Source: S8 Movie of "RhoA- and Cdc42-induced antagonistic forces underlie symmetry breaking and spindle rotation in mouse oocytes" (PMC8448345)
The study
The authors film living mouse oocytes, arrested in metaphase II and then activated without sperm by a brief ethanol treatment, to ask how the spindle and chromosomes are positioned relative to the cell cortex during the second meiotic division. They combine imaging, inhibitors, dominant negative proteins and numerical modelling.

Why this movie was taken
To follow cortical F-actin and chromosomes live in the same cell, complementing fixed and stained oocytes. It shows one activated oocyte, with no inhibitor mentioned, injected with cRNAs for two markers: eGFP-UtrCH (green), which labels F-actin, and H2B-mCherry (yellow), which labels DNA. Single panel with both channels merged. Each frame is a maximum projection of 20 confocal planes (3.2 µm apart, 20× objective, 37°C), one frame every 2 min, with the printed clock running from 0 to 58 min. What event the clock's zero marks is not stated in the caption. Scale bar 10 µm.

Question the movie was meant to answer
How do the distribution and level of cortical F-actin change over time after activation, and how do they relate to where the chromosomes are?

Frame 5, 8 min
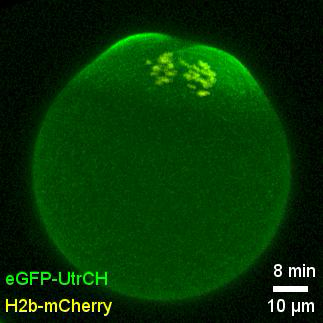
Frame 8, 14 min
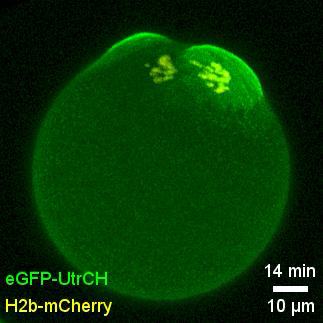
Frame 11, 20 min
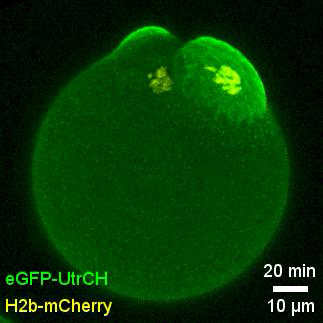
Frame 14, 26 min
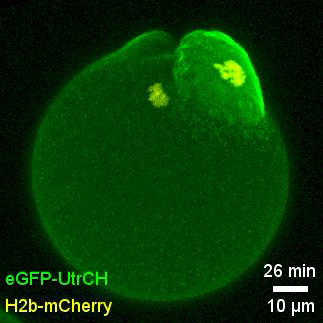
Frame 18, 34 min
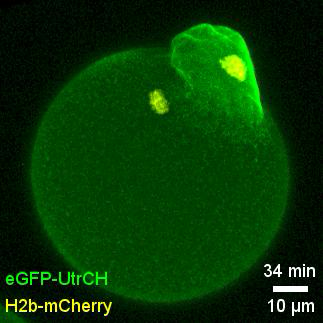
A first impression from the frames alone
The abandoned bulge grows taller as its chromatin leaves, then collapses after its actin falls. While the retained set sinks from about 16 min, the cortex above it becomes a narrower, taller bulge that peaks near 22 min. Its UtrCH drops sharply from 20 to 22 min, and the bulge flattens quickly later, fastest from 28 to 30 min. So the protrusion is not simply held up by chromatin or spindle beneath it. Inference: contraction around or within the cap, or pressure from the neighbouring furrow, makes a transient bulge that relaxes once the cortex loses actin. The delay between chromatin retreat and cap loss may reflect slow actin or upstream GTPase turnover.

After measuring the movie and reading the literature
Abandoned egg bulge rises briefly, then collapses
In one dividing mouse egg, the surface bump over the chromosomes that stay behind rises and narrows as they sink, then loses its actin and flattens; in four eggs measured, growth during sinking was clear in one, and flattening lagged the chromosomes in only two.

When a mouse egg completes its second division, two actin-rich bumps rise over the separating chromosome sets. One becomes the polar body; the other is abandoned and collapses. The reader noticed that in S8 the abandoned bump grows just as its chromosomes leave.

The main limit comes first: this is one egg. Among four control eggs measured, growth during chromosome sinking is clear only in S8. Height loss lags retreat at half-way by 5 min in S8 and 10 min in S1, but by only 0.4 and 1.5 min in S2 and S10, where the first loss even precedes retreat. No movie here images myosin, Cdc42 or RhoA, so the cause is untested.

Within S8 the observation stands. Between 16 and 22 min the bump rises from 3.8 to 5.9 µm over its own two bases while the retained set sinks from 6.1 to 11.7 µm. Its outer flank falls, apex UtrCH drops from 210 to 112 between 20 and 24 min, and the largest height loss comes at 28-30 min. The cap had been shrinking since about 10 min, much of the narrowing precedes 16 min, and the notch and opposite bump rise too. The foreshortened spindle leaves turning in the projection possible.

In S2 and S10 the bump rises by about 3-4 µm and later falls, but it rises with the retained chromosomes nearly still. In S1 it stays up, without a clear rise, while they sink about 9 µm, as the plateau in S1D Fig also shows. The reader's claim that the bump is not simply propped up by chromatin is therefore supported by persistence in two of four eggs and by growth without chromosome movement in two.

Two Cdc42T17N eggs show no rise like their control, and one Bi-2536 egg keeps two bumps without a furrow, judged by eye. This favours a bump built by the chromatin-induced cortex over one pushed up by the furrow, though S4 flow arrows enter and then leave it. The paper shows myosin filling the abandoned cap and suggests that contraction drives the collapse. Closure of the cap margin would explain the narrowing and rise, as inference only. Slow GTPase turnover is not needed.

The collapse, and actin falling with distance, are in the paper; this movie is Fig 4A. What is left as new is a small squeeze-like phase in one egg. A fair test is 3D height, chromatin distance and live myosin in many eggs, with the cap margin cut at the start of retreat.

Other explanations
(1) Normal two-protrusion growth overlapping early retreat, plus turning of the egg in projection: about 35%. FOR: in S2 (apex to pole 77.7 to 80.8 µm, 8-18 min) and S10 (apex up 13 px, about 3.7 µm, 8-18 min) growth occurs with retained chromatin nearly still; in S8 notch and other protrusion rise too; spindle foreshortened. AGAINST: the rise of 2.1 µm over the bulge's own bases from 16 to 22 min. 
(2) Furrow pressure or displaced cytoplasm as main cause: about 10%. FOR: S4 flow arrows enter the bulge at about 19-27 min and leave at 35-45 min. AGAINST: bumps without furrow in a Bi-2536 oocyte; no comparable rise with Cdc42T17N, although the paper says reverse streaming continues. A contribution is not excluded. 
(3) Height simply follows chromatin depth: about 5%. FOR: near-zero half-time lag in S2 and S10. AGAINST: S1 and S8, and growth without chromatin movement in S2 and S10. 
(4) Passive relaxation versus active myosin flattening is not separated here. Slow GTPase turnover is not required: cap shrinkage from 10 min and a distance threshold would do, and Fig 4C shows inner F-actin falling as inner distance rises, with no obvious delay.

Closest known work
PMC8448345 (opened; source, nearest): same two protrusions, same collapse, F-actin tied to chromatin distance, myosin contraction proposed for the collapse. Left as new: a brief narrowing and rise before it, in one oocyte. PMC3690527 (opened, passages): active Cdc42 in both anaphase II protrusions, later only one remains; Cdc42T17N prevents F-actin-rich protrusions; no height kinetics in the passages read. PMC3179692 (opened, passages): cap protrusion and a one-sided furrow act together in rotation; no overshoot of the abandoned side in the passages read. Maro 1984, cited by the source for retraction of the other protrusion: not opened. Wang and colleagues, cited for myosin-ring contraction and flow: not found by search, not opened, so overlap with it is unknown.

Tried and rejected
Bleaching, saturation and duplicated frames: rejected. Vertical drift: rejected by apex-to-pole and own-base heights. Turning out of plane: cannot be tested in a projection. First S2 and S1 attempts crashed and were rerun. The automatic bump measure works on the S10 control but failed in S7, where it gave negative values and missed bumps plain to the eye, so S7 is by eye only. The S1 trace is noisy, though its plateau agrees with S1D Fig. S10 was read only to 34 min; S8 apex values after 30 min hit the polar body.

